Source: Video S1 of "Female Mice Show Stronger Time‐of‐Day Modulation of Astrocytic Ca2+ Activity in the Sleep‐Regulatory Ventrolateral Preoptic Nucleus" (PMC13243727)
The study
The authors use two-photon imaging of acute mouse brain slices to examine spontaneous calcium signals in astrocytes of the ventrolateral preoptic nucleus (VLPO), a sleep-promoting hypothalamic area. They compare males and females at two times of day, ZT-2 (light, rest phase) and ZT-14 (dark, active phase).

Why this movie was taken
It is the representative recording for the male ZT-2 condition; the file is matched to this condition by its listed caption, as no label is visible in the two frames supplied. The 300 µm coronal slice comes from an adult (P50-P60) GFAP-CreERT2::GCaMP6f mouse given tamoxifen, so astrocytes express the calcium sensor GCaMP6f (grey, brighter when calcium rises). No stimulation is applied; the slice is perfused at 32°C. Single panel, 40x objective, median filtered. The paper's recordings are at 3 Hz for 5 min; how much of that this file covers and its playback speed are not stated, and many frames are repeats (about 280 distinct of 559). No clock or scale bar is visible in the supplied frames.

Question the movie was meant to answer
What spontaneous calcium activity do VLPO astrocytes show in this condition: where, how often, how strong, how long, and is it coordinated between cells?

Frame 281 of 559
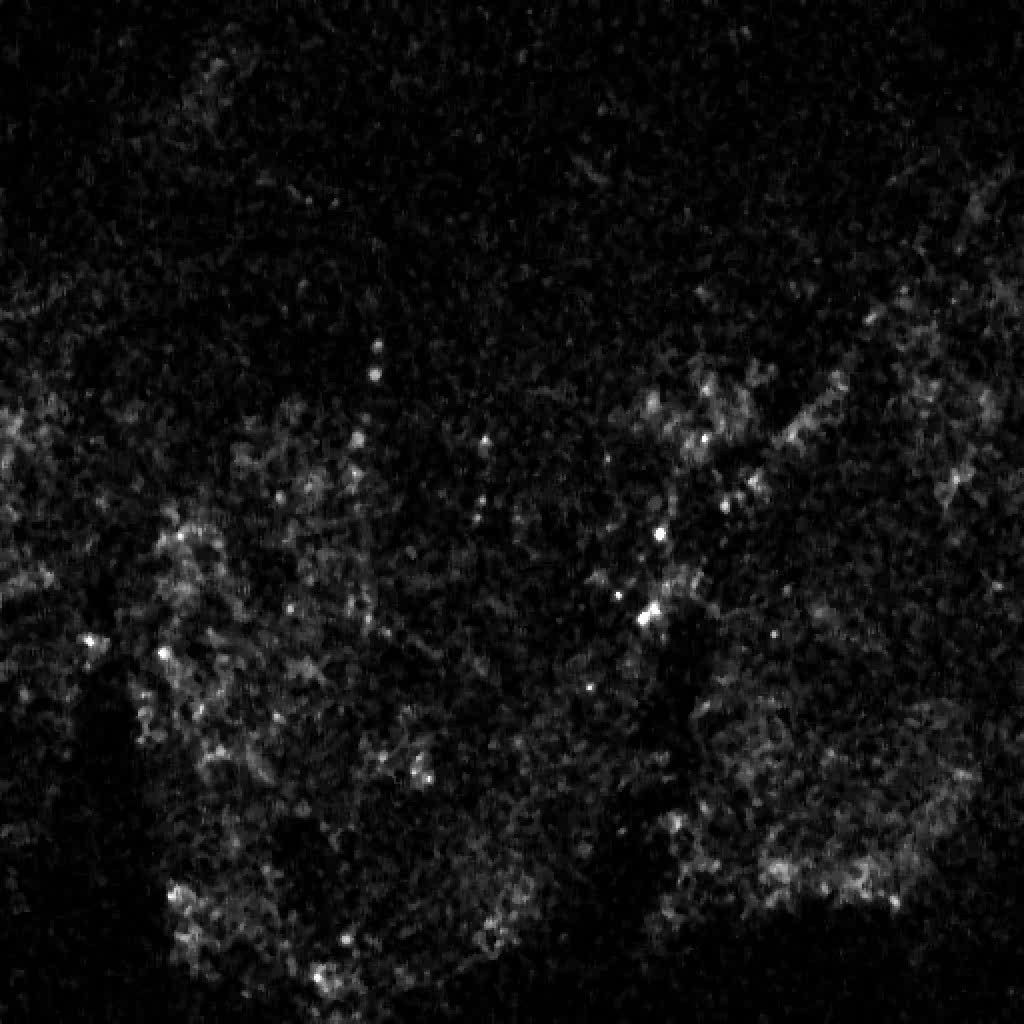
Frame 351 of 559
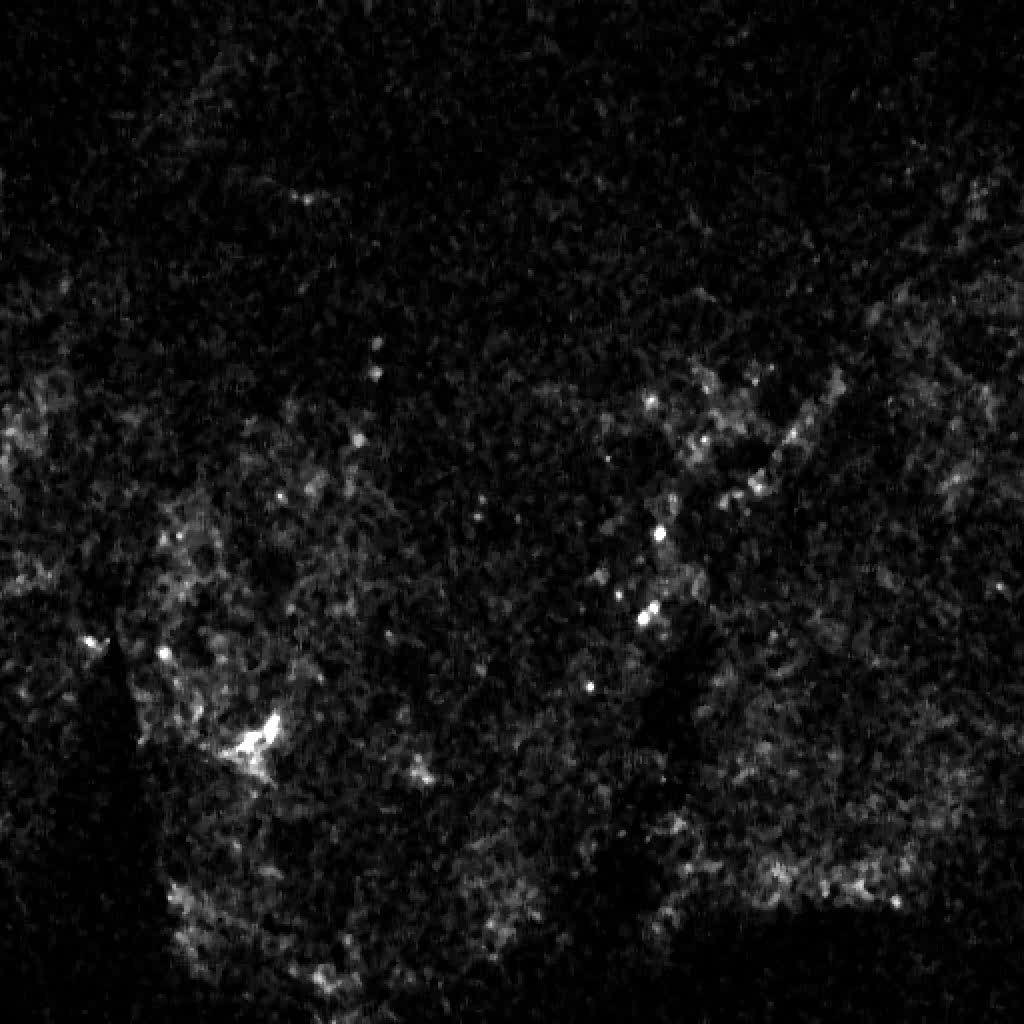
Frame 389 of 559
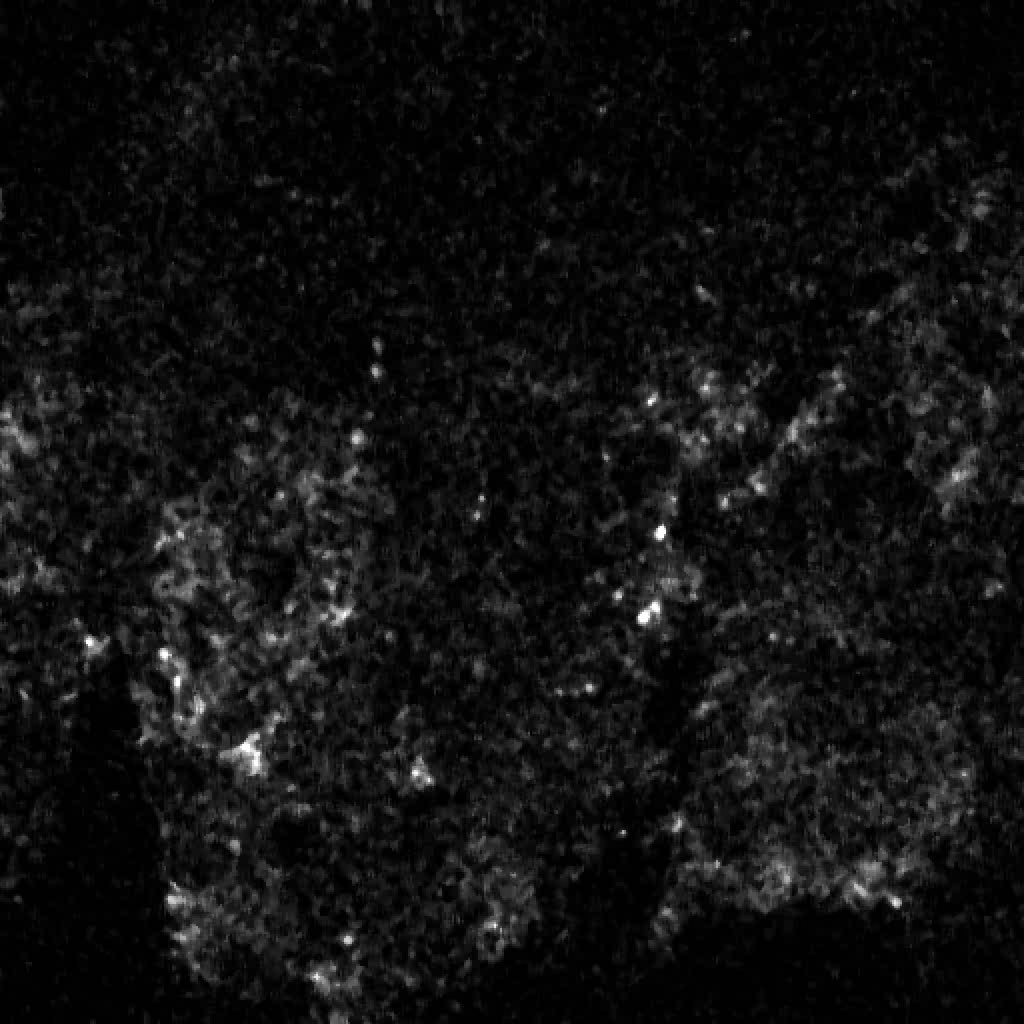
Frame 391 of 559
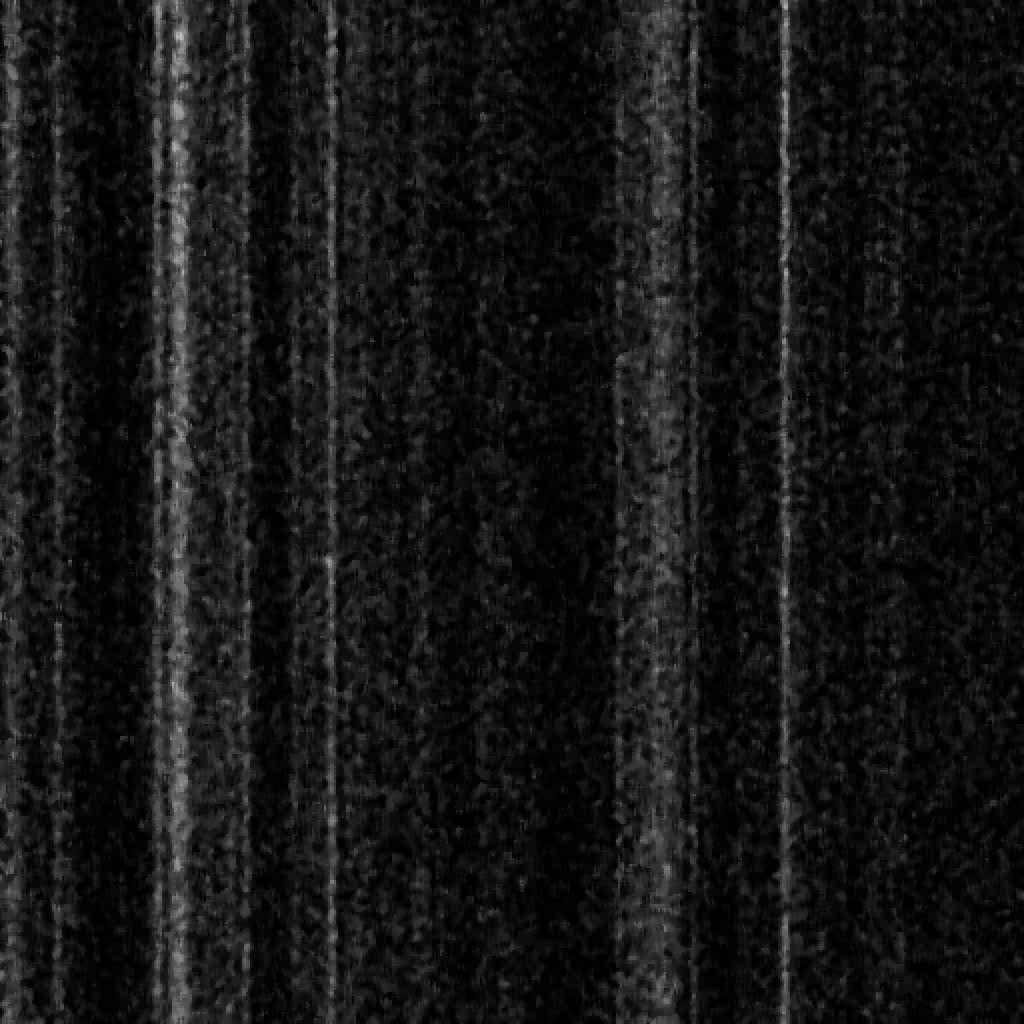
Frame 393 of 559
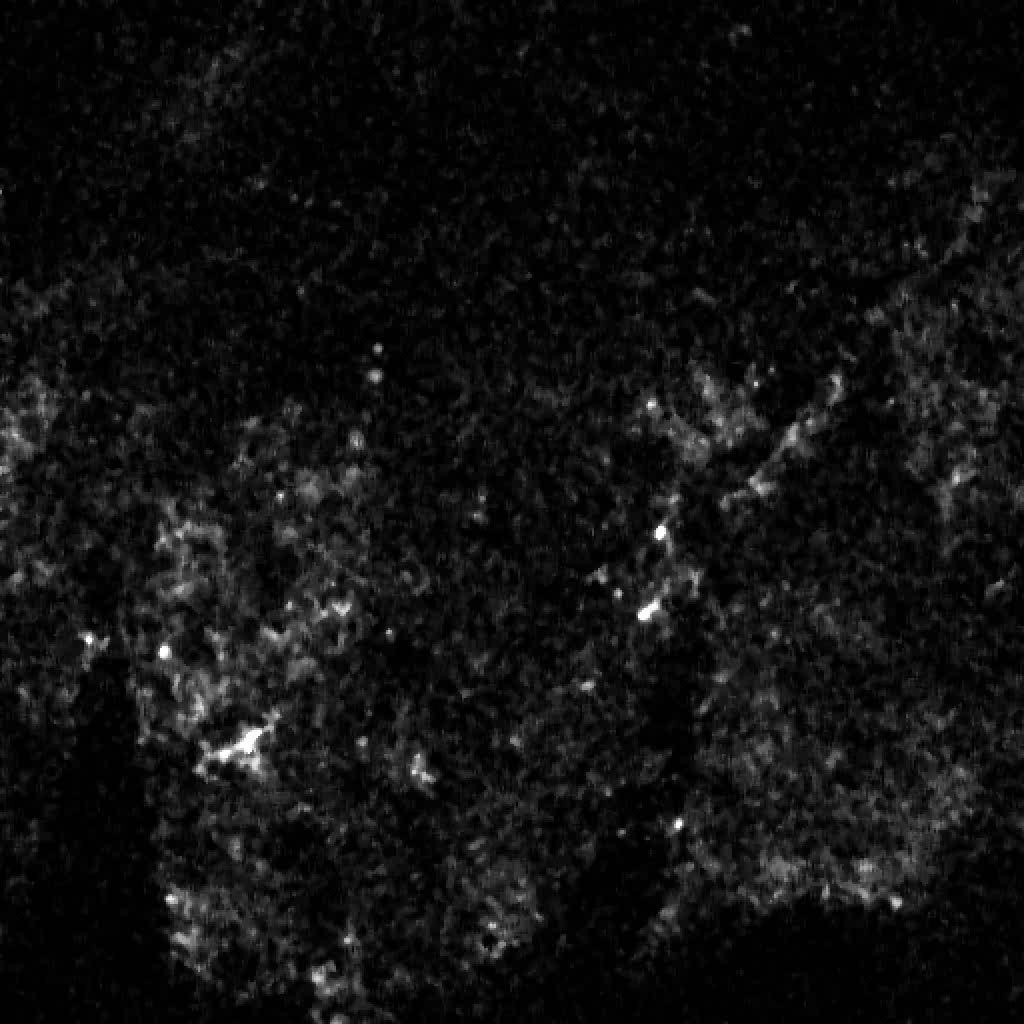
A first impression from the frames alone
Triangular rhythm breaks down as the stellate compartment takes over. The triangle flares about every 19 frames until 258, then only near 294, 332, 365 and 375 before a pause to about 441. Over much of this time the stellate compartment is strongly active, staying raised from about 326 until soon after 408. The triangle resumes about 30 frames after the stellate one goes quiet. Yet stellate surges can also precede triangle flares, at 332 and 365. Short-term excitation combined with longer-term suppression would fit both, for example spreading IP3 or calcium that first triggers release and then desensitises receptors or depletes a shared store. It happens only once, so coincidence is possible.

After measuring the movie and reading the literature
Calcium flares slow, but not because neighbour brightens
A small spot in a brain-slice astrocyte field flashed regularly with calcium and then irregularly, but only one such episode was recorded, the slowing began before the neighbouring structure's long bright phase, and 3 of the spot's 18 flashes fell within that phase, about as many as chance predicts.

The decisive tests, repeated plateaus in this pair or a plateau evoked in one part, cannot be run: there is one plateau. The tests that could be run came out against the proposed interaction.

What is seen is real. A compact triangular structure flares at intervals of 15 to 22 frames from 125 to 258, then at 294, 332, 366 and 375, then not until 444. The nearby stellate structure stays raised from 326 to 409. Seven such regular intervals are unlikely by chance (p = 0.012), so loss of regularity is supported. A fall in rate is less secure: 8 flares in 138 frames against 4 in 182 gives p = 0.14.

Suppression by the plateau does not fit. The slowing begins nearly 70 frames before it. Three of the 18 flares fall inside it, against 2.7 to 3.4 expected from circular shifts. Silence continues for 31 frames after it ends. In the active epoch, every shift gave at least two flares, so complete silencing would have been detected; modest slowing would not.

Excitation is seen once. At 361-366 calcium crosses a bridge from the stellate arm to the triangle, and a process beyond it lights up. This is 1 of 18 flares. Several others have small bridge signals that may be blur, and the flare at 332 has none. Only 4 of 12 stellate peaks are followed by a flare within 7 frames, against 3.4 expected. Signal can pass between these structures; that it usually does is not shown.

Two further facts matter. The process beyond the triangle stays raised from 362 to about 435, close to the 376-440 pause, but its shift test is null and earlier weaker elevation there left the rhythm intact. Focus also settled early and softened slowly later, while a process at left lost its fluctuations from about 376. Shared rundown or axial drift could therefore contribute, although the triangle flares again without better focus. The silence before 125 may be partly focus.

In two female movies, 0 of 49 overlapping neighbour pairs showed a significant deficit during plateaus, with low power; male ZT-14 was not testable.

The source paper does not report this pair or analysis. Random astrocyte spike intervals with a recovery time are known, as are plateau responses and activity-dependent propagation. I judge this ordinary local calcium activity with occasional spread. Mechanism and cell identity are inference.

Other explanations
1) Short-term excitation from stellate to triangle as a general rule (about 12%). Came out negative: cross-correlation at lags 0-8 peaks at 0.11, p = 0.31; 4 of 12 stellate peaks are followed by a flare within 7 frames, 3.4 expected, p = 0.45. For: one clear wave (1 of 18 flares), crossing the bridge at 363 and reaching the triangle at 365-366; bridge rise 151 grey levels. Smaller bridge rises of 27-54 accompany flares at 178, 236, 444, 458, 474, 527 and 553 (527 lies in the light jump; windows without flares reach 25), and could be spread either way or blur from the triangle. At 332, which the first reader cited, the bridge rises only 8, within noise. 2) Longer-term suppression by the stellate plateau (about 10%). For: one loose overlap, and resumption about 35 frames after it. Against: slowing begins first, rate during the plateau is not reduced, longest silence outlasts it. Stellate transients at 269 and 307 could be invoked afterwards, but 236 and 258 also followed or accompanied stellate peaks. 3) Suppression tied to a third process at about (168, 306), raised 362-435 and nearly matching the 376-440 pause (about 8%). Against: weaker elevation there around 160-195 left the rhythm intact; shift test 2 against 2.4-3.0, P 0.50 and 0.32. 4) Slow axial focus change or shared rundown (about 10%). For: puncta sharpness falls from 74 to 68, image match falls to about 0.91, and another process at left loses its fluctuations from about 376 onward without recovery (SD 6-9 to 3.9). Against: the triangle returns at 444 while focus is no better.

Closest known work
Nearest, opened in part: PMC2917103: spontaneous astrocyte calcium spikes have random intervals, their SD rising linearly with the mean after a recovery time, ranging from irregular to more periodic. Same kind of variability; cultured cells, no neighbour plateau. PMC11089000 (opened in part): process-to-soma propagation in hippocampal astrocytes, weaker after high activity in the previous 20 s at low arousal; closest precedent for spread plus activity-dependent reduction, but in vivo. PMC5660282 (opened in part): single-peak, multi-peak, plateau and long-lasting responses differing by compartment; ATP-evoked. PMC6284150 (opened in part): model in which ER exchange between processes and soma severely curtails soma spikes; closest theory for a shared store. Abstract only: PMC11649242, PMC2928752. What is left as new is only a single VLPO example of regular flares becoming irregular, with one wave from a neighbour.

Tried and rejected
Circular-shift tests for the stellate plateau, the third process and their union: no deficit. Short-lag cross-correlation and peak-following counts: chance level. Direct rate comparisons: p = 0.14 to 1.0. Slow-trend correlation is -0.58 over the whole record but +0.16 in the active epoch; dominated by trend, discarded. Early silence (1-124) as evidence that pauses need no plateau: withdrawn as strong evidence because focus was settling. Automatic pair search in four movies: no deficits, low power. First bulk load of the other movies gave no output and was repeated.

